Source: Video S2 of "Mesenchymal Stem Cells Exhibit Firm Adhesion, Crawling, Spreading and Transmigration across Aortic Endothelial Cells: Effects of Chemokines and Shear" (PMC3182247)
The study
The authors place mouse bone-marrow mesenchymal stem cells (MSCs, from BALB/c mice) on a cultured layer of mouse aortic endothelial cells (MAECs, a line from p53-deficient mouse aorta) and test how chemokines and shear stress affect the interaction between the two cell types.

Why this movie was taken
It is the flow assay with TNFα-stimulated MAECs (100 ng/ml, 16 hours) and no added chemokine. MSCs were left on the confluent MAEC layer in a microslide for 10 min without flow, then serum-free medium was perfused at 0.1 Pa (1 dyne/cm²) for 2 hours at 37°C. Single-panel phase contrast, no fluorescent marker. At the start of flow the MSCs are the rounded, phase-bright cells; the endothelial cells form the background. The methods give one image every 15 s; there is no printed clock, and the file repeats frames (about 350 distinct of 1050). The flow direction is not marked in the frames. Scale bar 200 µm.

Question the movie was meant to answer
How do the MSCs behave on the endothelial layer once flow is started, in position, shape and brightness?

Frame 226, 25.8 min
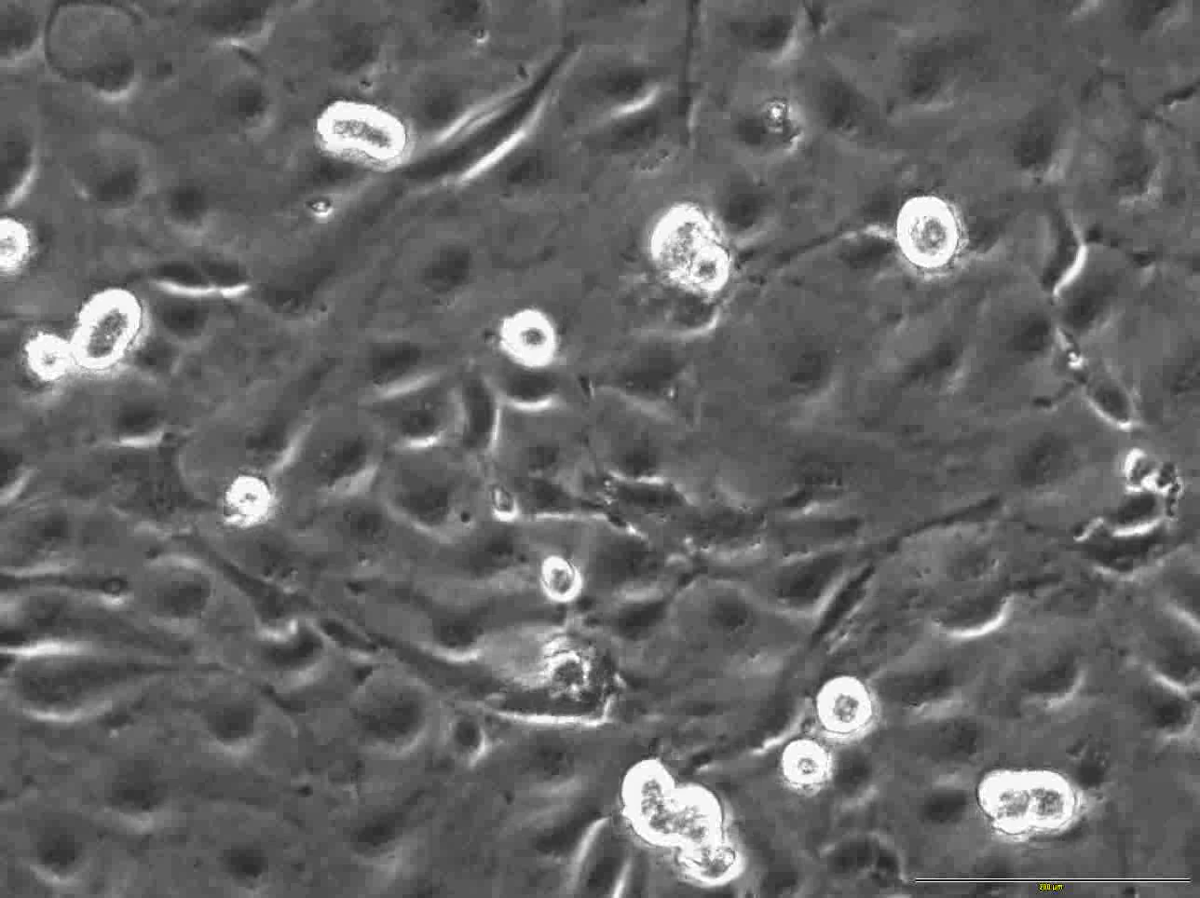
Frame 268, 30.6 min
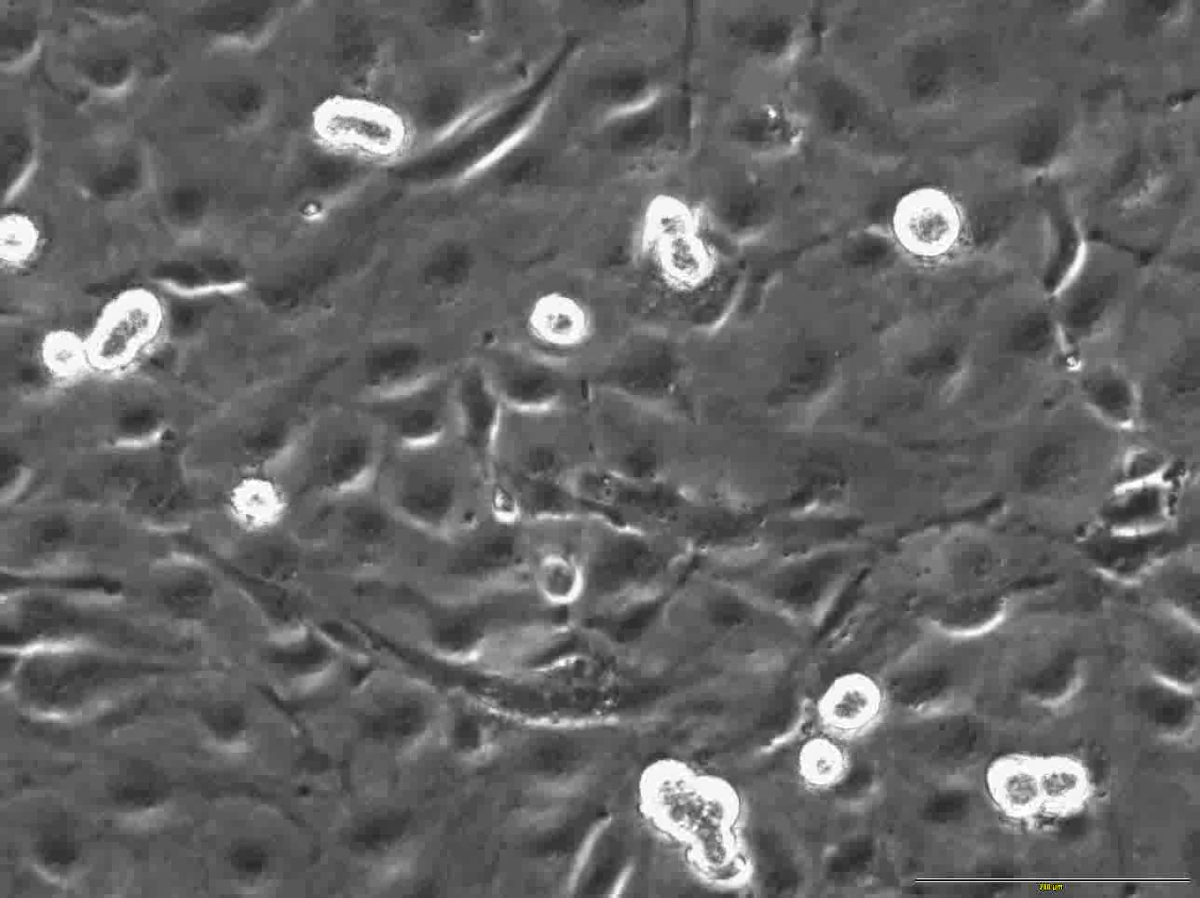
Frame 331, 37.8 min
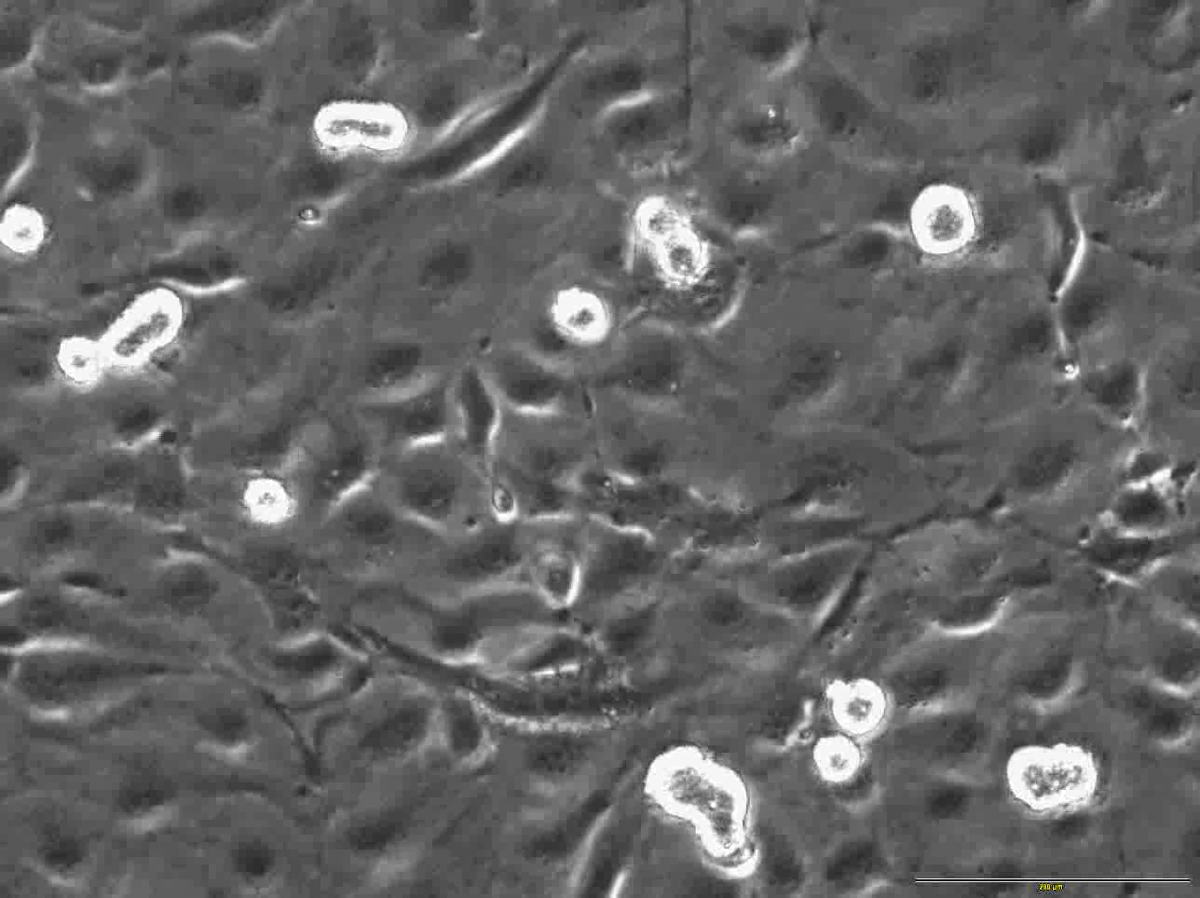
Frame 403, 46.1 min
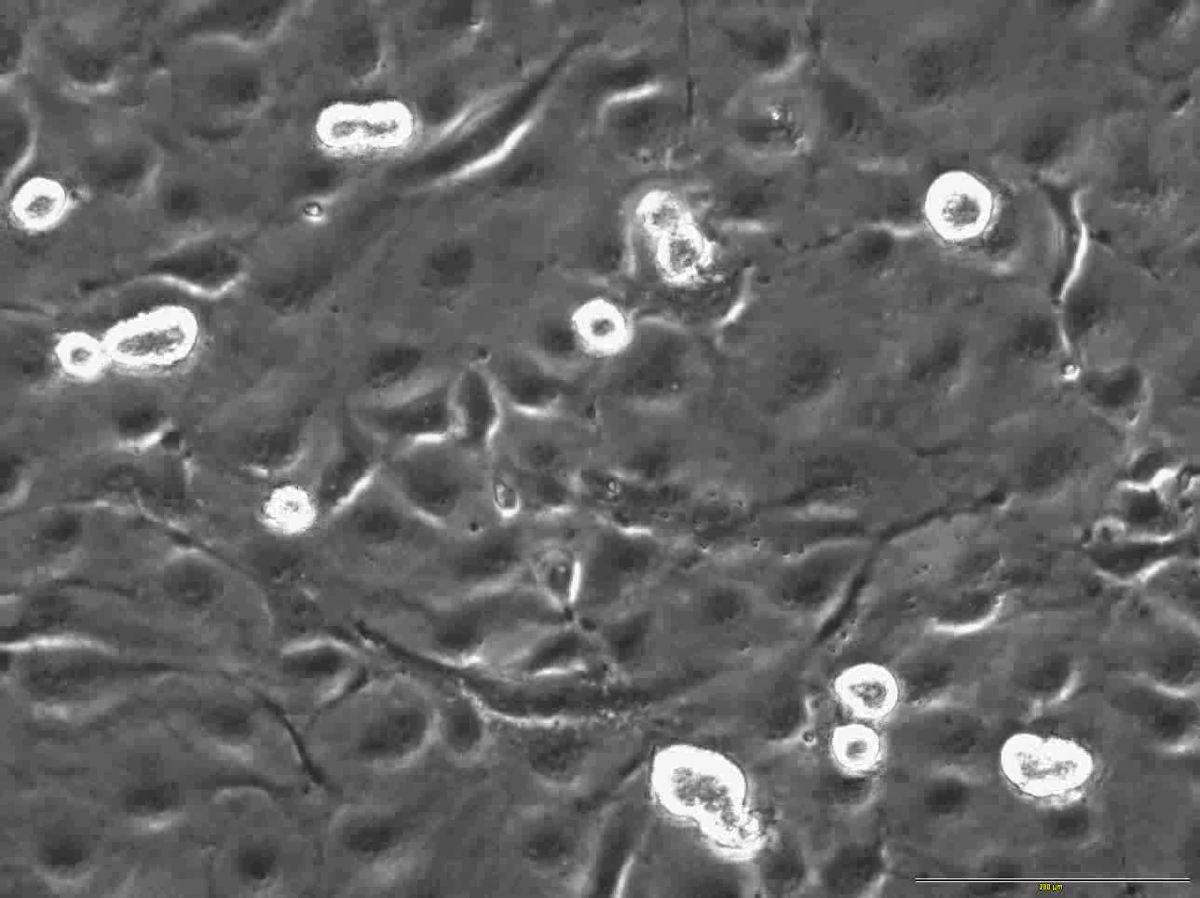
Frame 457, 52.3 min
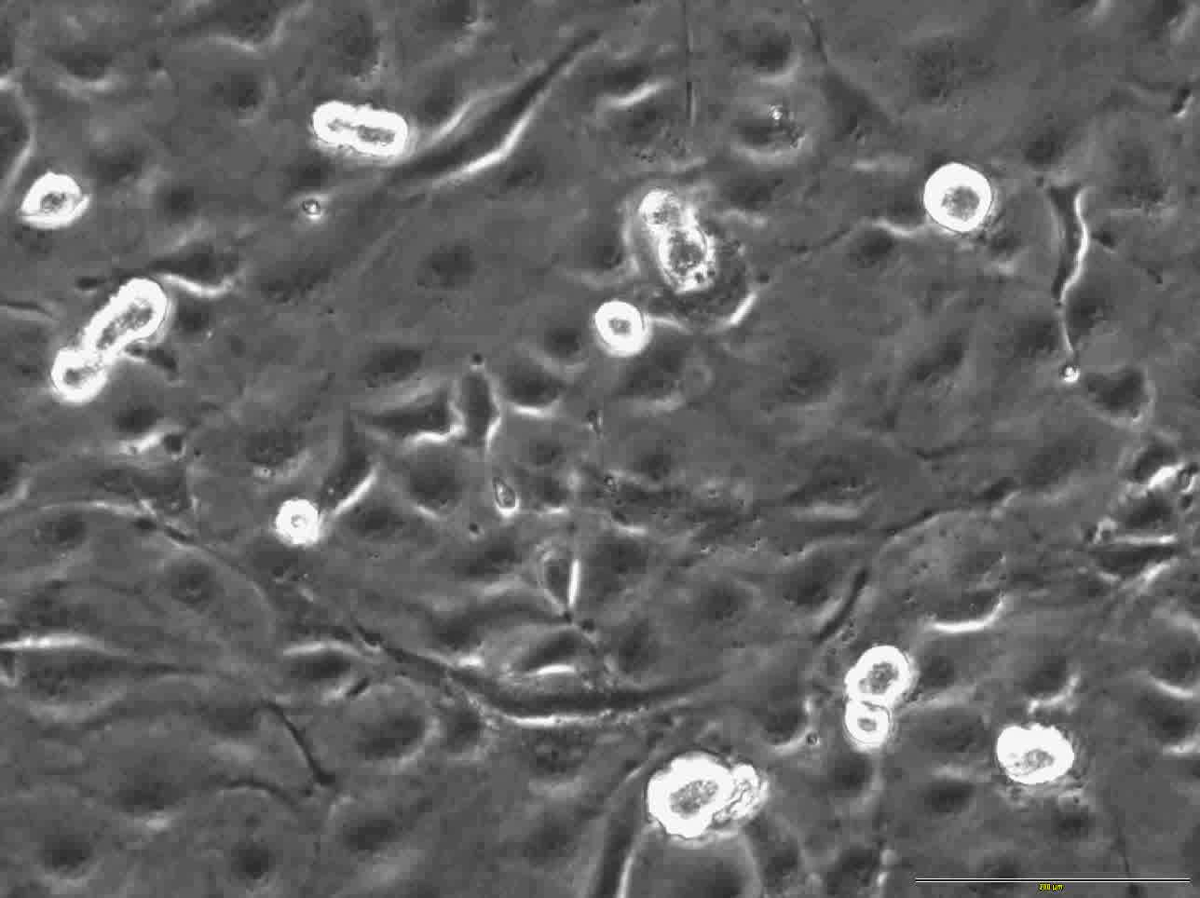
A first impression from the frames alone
MSCs lose height by two routes: a granular sheet, or a smooth lens that closes into a junction-like seam. Seen: the long-ridge MSC and the lower right pair push out a ragged fringe and become broad granular sheets. The small oval cell instead becomes a smooth rim around a background-grey interior, then an arc, then one bright line on a border. The central MSC becomes a pointed smooth lens and then a bright seam, with no visible granular sheet. Established: phase-bright to phase-dark change accompanies transmigration in leukocyte assays, but spreading also causes it. Inference: the lens-seam cells may wedge between endothelial cells, with the seam as the endothelial margin, while granular cells spread on or into the layer. The notes treat these as one spreading process. The oval cell's identity is uncertain and there are only about two lens cases.

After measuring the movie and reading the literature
Stem cells flatten with smooth or grainy edges
Stem cells settling on an artery-lining cell layer lose their bright rounded look with or without a grainy skirt, but five of the six grainy cases also form the bright line said to mark a separate route, so two routes are not shown.

The claim of two routes needs three things: separable classes, seams that lie at endothelial junctions, and knowledge of whether each cell is above, between or below the endothelium. The first came out against on measurement, the second found no support in a weak test, and the third cannot be tested in unlabelled phase contrast.

The appearances themselves are real. A rounded cell is bright because it is tall. The oval cell goes from ring to cup to line, and the central MSC from ring to pointed lens to line. The ridge MSC throws out a ragged, granular skirt. Scoring every readable event by eye, not blind, in S2 and S3 gave 13: seven smooth, five with granules and a bright line, and one granular only. Thus five of six granular events also form the bright line, including the lower right pair that the first reader used as the granular example. Seam and granules are not alternatives. Against my reading, the seven smooth events do lack a clear skirt, so that visible difference stands.

Measurement does not turn it into two classes. Speckles number 41 in the lower right pair and 14 in the central MSC, but 25 in the ridge cell and 19-25 in the oval; a tighter count failed. Darkening times overlap: 3.4-6.9 min with granules, 2.1-16.5 min without. None of six testable seams lay on a significantly bright earlier line, although cells move and the test is weak.

Bright lines as strong as the seams were already present in S2 at frame 101. In S3, however, strong lines rise from 3 to 34, so many are new; MSC entry or a change of contrast could explain that. Nor does the cell vanish into the line: dark areas remain beside both lines. The oval cell is about 0.6 of the ridge MSC's diameter and may not be an MSC.

The best account is one family of flattening events with variable edges, some perhaps incorporating into the layer. What drives the difference is unknown. The source paper reports spreading as one behaviour; Figure 3C-D shows a mixed cell without comment, and Figures 2 and 4 do not divide cells by edge. The nearest opened paper shows tumour cells darkening as they incorporate between endothelial cells, with location proven. What remains new is a small description from two movies.

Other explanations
1. Two distinct routes (junction wedging versus spreading on or into the layer): about 15%. For: 7 of 13 events lack a granular skirt; S3 smooth cells end angular. Against: 5 of 6 granular events also have the line; texture and speed do not separate; 0 of 6 testable seams lay on a significantly bright earlier line (a weak test).
2. Different cell type or state (small, dying or endothelial cells) gives the smooth look: about 12%. For: the oval is about 0.6 of the ridge MSC's diameter. Against: the central MSC and the S3 pair start as ordinary bright rounded cells.
3. Imaging or compression creates the apparent classes: about 8%. For: texture scores unreliable. Against: both looks coexist in single frames and persist over many frames.

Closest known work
Nearest opened: PMC4183660 (passages): breast cancer cells on HUVEC turn from phase-white to dark over 40-60 min as they incorporate between endothelial cells; VE-cadherin is displaced and orthogonal views show them between, not under. Same: brightness loss with flattening at the monolayer. Differs: tumour cells, different assay, location proven.
PMC4266671 (passages opened): uveal melanoma cells intercalate only at endothelial junctions and flatten to endothelial-like shape. Differs: cell type, DIC and confocal.
PMC3182247 (source): MSC spreading under flow; cites Steingen et al. on MSC integration (that paper not opened).
PMC6433661 (search abstract only): cancer cell intercalation by electron microscopy.
Left as new: only the description that MSCs under flow darken with or without a granular skirt (7 smooth, 5 mixed, 1 granular of 13).

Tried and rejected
Speckle counts: no reliable classes. Flattening speed: overlaps. A first window test for bright background lines gave zero, but a seam is too thin to pass its 97th-percentile rule, so it is void; replaced by a line detector that does find the oval and central seams. Earlier-border test: no seam reached the 0.95 rank, against both the wedge-at-a-border idea and my own earlier suggestion that local borders decide the look; I withdrew the side-specific claim. The oval crop in a check was misplaced and redone. Upper central pair too tangled to score; right-hand cell flattens only at the end. Searches 23, 24, 31, 32, 35 and 36 found no MSC paper describing these forms; that does not show absence.

